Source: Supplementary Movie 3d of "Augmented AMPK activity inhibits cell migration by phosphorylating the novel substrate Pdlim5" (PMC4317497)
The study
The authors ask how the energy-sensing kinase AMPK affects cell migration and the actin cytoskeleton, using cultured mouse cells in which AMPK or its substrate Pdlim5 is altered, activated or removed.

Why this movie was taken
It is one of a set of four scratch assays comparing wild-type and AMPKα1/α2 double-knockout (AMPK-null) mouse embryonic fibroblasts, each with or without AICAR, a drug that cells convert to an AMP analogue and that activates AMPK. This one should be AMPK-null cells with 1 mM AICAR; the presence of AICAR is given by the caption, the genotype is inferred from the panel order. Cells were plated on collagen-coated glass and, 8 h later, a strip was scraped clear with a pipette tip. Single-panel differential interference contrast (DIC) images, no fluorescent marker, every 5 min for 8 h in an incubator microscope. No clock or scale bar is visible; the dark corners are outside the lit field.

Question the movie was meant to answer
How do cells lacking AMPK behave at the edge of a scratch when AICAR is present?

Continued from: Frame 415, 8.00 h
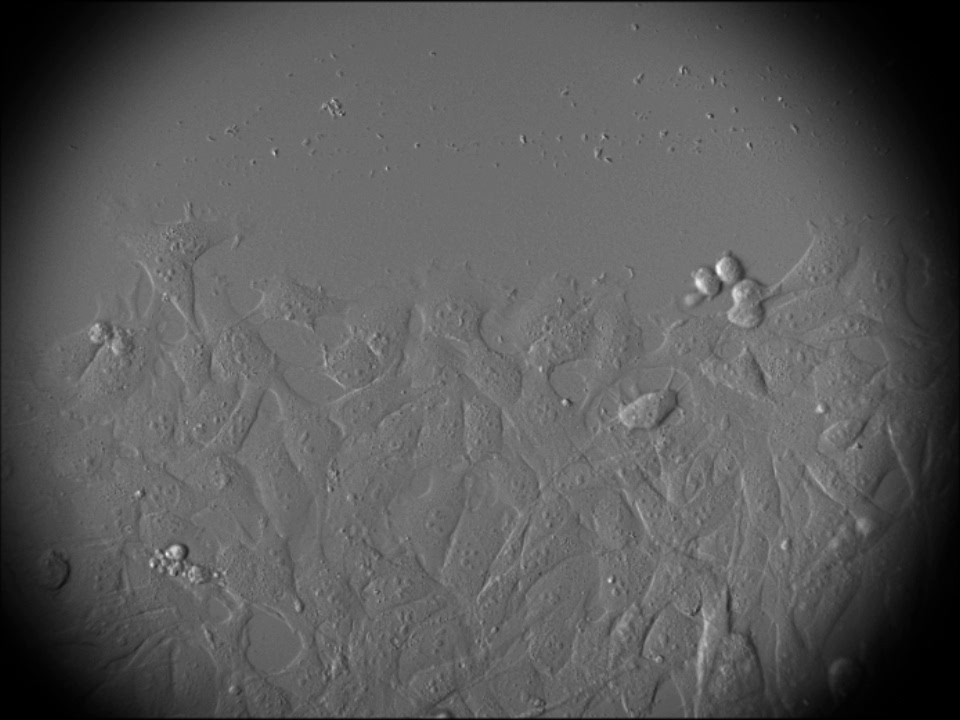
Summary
Mouse embryonic fibroblasts advance into the scratch by pushing out ruffled lamellipodia, gripping the collagen and drawing their bodies forward, presumably through branched actin, integrins and myosin II. The edge gains ground from the first hour, at about its average pace, although much of that is protrusion. From about 1.8 to 3.9 h cell bodies follow, and two leading groups, the left-centre cells and the wedge, move ahead of a lagging bay. From about 4.1 to 5 h the front nearly stalls while the wedge reshapes itself. Its lead cell loses its rear tie by 5.08 h without surging, and the leftmost lead cell breaks away by 5.41 h. Cells then spread into the bay, making the front more even by 6.5 to 8 h. By 8 h the front has moved by about 30% of the field's height, although the gap stays open. About fifteen divisions, some inferred, interrupt movement locally, and most daughters respread within about an hour. Two cells probably die, from about 2.0 and 7.7 h; another blebs and recovers. The file holds only 72 distinct images, 5.9 h at the stated five-minute interval, so labelled times may be up to a third too long.

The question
With AICAR, presumed AMPK-null cells keep protruding, translocate as a loose sheet and divide; 0.00, 3.94 and 8.00 h show the advance, and 2.61 and 5.53 h show bodies following protrusions. The companion movies, with genotypes again inferred from panel order, give the comparison. The mean front advances about 31% of field height here and 35% in the untreated null movie, so AICAR slows these cells little, if at all. In the wild-type pair it advances at least 66% untreated, running out of the field, but only about 27% with AICAR. An AICAR effect that needs AMPK fits this, and matches work in smooth muscle cells where AMPK phosphorylates Pdlim5 and weakens Rac1-Arp2/3 protrusion (PMC8342753). Untreated null cells are themselves slower than untreated wild type, which leaves less room for AICAR to slow them. AICAR also has AMPK-independent actions (PMC8147799). One field per condition cannot separate 31% from 35%, and division adds cells, so advance is not purely migration. Divisions and a blebbing death also occur in the untreated null movie, so they need not be due to AICAR.

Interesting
Several cells seem to divide without a captured full sphere, keeping tapers or a lens shape (4.62, 5.08, 8.00 h). Retained adhesions, or weaker mitotic cortical tension without AMPK, could explain this. Confidence is moderate for the shapes and low for the cause, since rounding may fall between frames. Other work finds centrosome amplification and chromosome missegregation in AMPKα1-null fibroblasts (PMC7216113), which DIC cannot show. Faster imaging of wild-type and null cells with labelled paxillin, phospho-myosin and chromosomes would test it.

Losing a rear attachment did not speed the wedge's lead cell (4.97 to 5.20 h) or the leftmost lead cell (6.32 to 6.65 h), so front adhesion or protrusion may limit their advance. Confidence is low, from two cells. Laser-cutting tails while measuring traction forces would test it.

Leadership changes hands: a follower reaches the front by 2.3 h, and as the lead cell rounds and divides (7.56 to 8.00 h), a right-hand neighbour lies ahead. Leading may depend on opportunity rather than fixed identity. Confidence is moderate. Tracking nuclei and ablating or mitotically arresting leaders would test it.

